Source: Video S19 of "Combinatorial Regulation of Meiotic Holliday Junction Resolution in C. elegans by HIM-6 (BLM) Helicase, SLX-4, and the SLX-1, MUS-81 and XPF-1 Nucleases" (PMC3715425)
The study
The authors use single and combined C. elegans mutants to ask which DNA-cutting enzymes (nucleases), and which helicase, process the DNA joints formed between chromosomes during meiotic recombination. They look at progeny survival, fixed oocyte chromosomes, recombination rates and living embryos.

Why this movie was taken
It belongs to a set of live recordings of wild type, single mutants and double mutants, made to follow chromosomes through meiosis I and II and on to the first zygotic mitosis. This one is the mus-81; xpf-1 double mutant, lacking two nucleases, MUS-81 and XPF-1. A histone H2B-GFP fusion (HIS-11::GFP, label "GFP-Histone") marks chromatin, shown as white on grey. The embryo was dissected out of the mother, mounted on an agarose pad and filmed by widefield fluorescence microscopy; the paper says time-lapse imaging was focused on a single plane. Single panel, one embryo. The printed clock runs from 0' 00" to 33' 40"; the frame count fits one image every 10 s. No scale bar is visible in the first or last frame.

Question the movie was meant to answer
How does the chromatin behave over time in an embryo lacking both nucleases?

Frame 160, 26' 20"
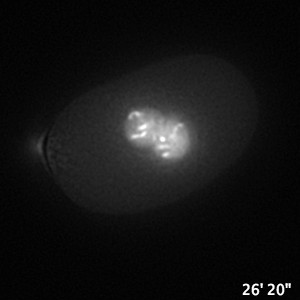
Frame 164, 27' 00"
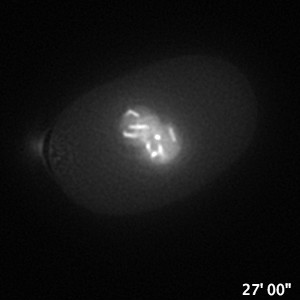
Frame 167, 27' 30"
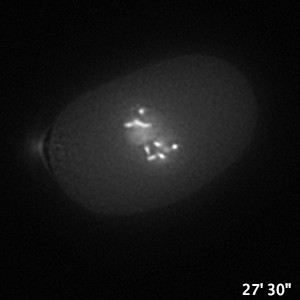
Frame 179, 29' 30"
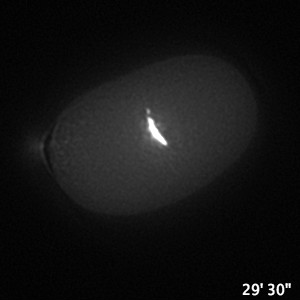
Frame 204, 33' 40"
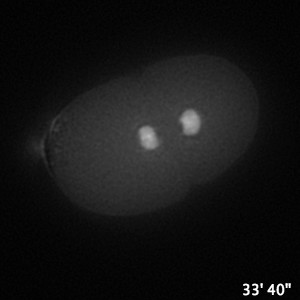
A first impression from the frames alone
Facing spurs on both anaphase sets, with a dot between them: possible stretched or broken bridge. Frames: at 30' 40" a faint dot lies between the sets and the posterior set has a corner spur pointing toward it. At 31' 40" and 32' 40" the anterior set also seems to carry a fine projection on the same flank, facing the posterior spur. A small bump still marks that side of the posterior nucleus at 33' 40". The notes tracked the dot and the posterior spur, not this facing pair. Inference: spurs on both sides with material between them suit one trailing chromatid pair, or a bridge too thin to show along its whole length, better than an unrelated speck. Possible sources are unresolved joints, a fused maternal chromosome, or a merotelic attachment on a holocentric chromosome. The anterior projection is faint and close to resolution.

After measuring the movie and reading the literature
Trailing chromatin speck and one spur at anaphase
In the first division of one worm embryo lacking two DNA-cutting enzymes, a faint speck trails between the separating chromosome sets and one set keeps a spur on the same side, but no thread joins them and the authors already mention weak bridges at this stage.

When the one-cell embryo first divides, each chromosome's two copies should part cleanly. The first reader saw, in this mus-81; xpf-1 embryo, a dot between the parting sets and a pair of facing spurs, and read them as a stretched or broken bridge.

The test that the bridge claim most needs came out against it. Along the line from dot to posterior spur the signal is no brighter than beside it (mean -0.5 grey levels, frames 186-189), while an added line of amplitude 8 would have read 7.0, and the visible thread in mus-81; him-6 reads 2.4 to 12.3. A thinner bridge is not excluded.

Two parts of the observation do hold. The dot is clear in 4 of 19 frames, with prominence 12-17. It is the only four-frame track of that strength, and four movies without a visible bridge show no such speck in 53 frames. The posterior spur sits at the same corner in 13 of 16 frames; control posterior sets show one so far inward in 2 of 53. However, the overtly bridged movie also lacks such an inward spur (0 of 6), so it is not a reliable sign of a bridge.

The anterior spur does not stand as a separate structure. In 190-191 it is on the track of the dot, and later it is no stronger than specks around the sets. So there is one dot and one spur. This movie is also speckled: one speck outside the gap links over seven frames, with prominence up to 13.

A weak or torn bridge remains the commonest-sense reading, at about 40%. A lagging chromatid is a rival, since a bright body lay off that plate edge just before anaphase. A fragment and ringing around saturated chromatin are the others. The cause is untested: nothing here links the dot to unresolved meiotic joints, slx-1; xpf-1 lacks the feature, and there is one embryo per genotype.

The source paper already covers the matter. Citing Videos S19-S21, it says that a modest level of chromatin bridge formation was visible in this division. Figure 6, the only figure of these recordings, does not plot it. A later paper describes barely visible first-division bridges in slx-4 embryos. What is added is the position and timing of one weak example, so the score is low.

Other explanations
1. Lagging or merotelically attached chromatid (about 20%). For: a bright body (peak 164 or more) lay off that plate edge in 178-181 and joined it just before anaphase. Against: the dot peaks at only 91-101 raw, though defocus could dim it; no kinetochore marker to test it.
2. Acentric or broken fragment near the anterior set (about 20%). For: compact, no thread, ends near the anterior set. Against: leaves the posterior spur to coincidence; a fragment of a holocentric chromosome can bind the spindle (established knowledge).
3. Ringing or deconvolution artefact around saturated chromatin (about 20%). For: softWoRx deconvolution in Methods (not stated specifically for these movies); dark and bright specks around the sets; a 7-frame track outside the gap up to prominence 13. Against: the dot is the strongest and only 4-frame track >=10, and 0 such specks in 53 control frames. It is the likely account of the late anterior 'spur' in 192-198.
4. Ordinary ragged set edge: explains brief protrusions in controls, less well a corner spur in 13 of 16 frames.

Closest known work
Nearest: PMC3715425 (source, passages read) reports modest chromatin bridges in the first zygotic division for this very movie; it gives no position, timing or count.
PMC5820297 (passages read): first-division bridges in slx-4 embryos, barely visible and efficiently resolved; LEM-3 processes bridges late in mitosis. Same kind of event, different genotype.
PMC6007928 (passages read): linkages in meiotic divisions of nuclease mutants, not the first mitosis.
PMC3715453, PMC3715419 (passages read): bridges in mus-81;xpf-1 oocytes; the passages returned did not describe the first mitosis.
PMC2770170 (passages read): him-18/slx-4 bridges and laggards at meiosis I (9/15 oocytes).
PMC6303103 (opening in search only): merotelic attachment in C. elegans embryos.
Left as new: only the position and timing of one weak example.

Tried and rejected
A first DoG detector scored the halo around the sets in every movie, wild type included, and was replaced by peak prominence. Fixed-offset sampling of the anterior projection was contaminated by set edges. The mid-gap profile by lateral position found S21's thread (+5.9) but only up to +3.4 here, no more than in bridge-free movies by more than noise (up to 3.2). Outline opening was unreliable in the first anaphase frames, when sets are narrow. Cannot be run: z-stack depth, kinetochore or ultrafine-bridge markers, blind scoring over many embryos, raw unsaturated data.

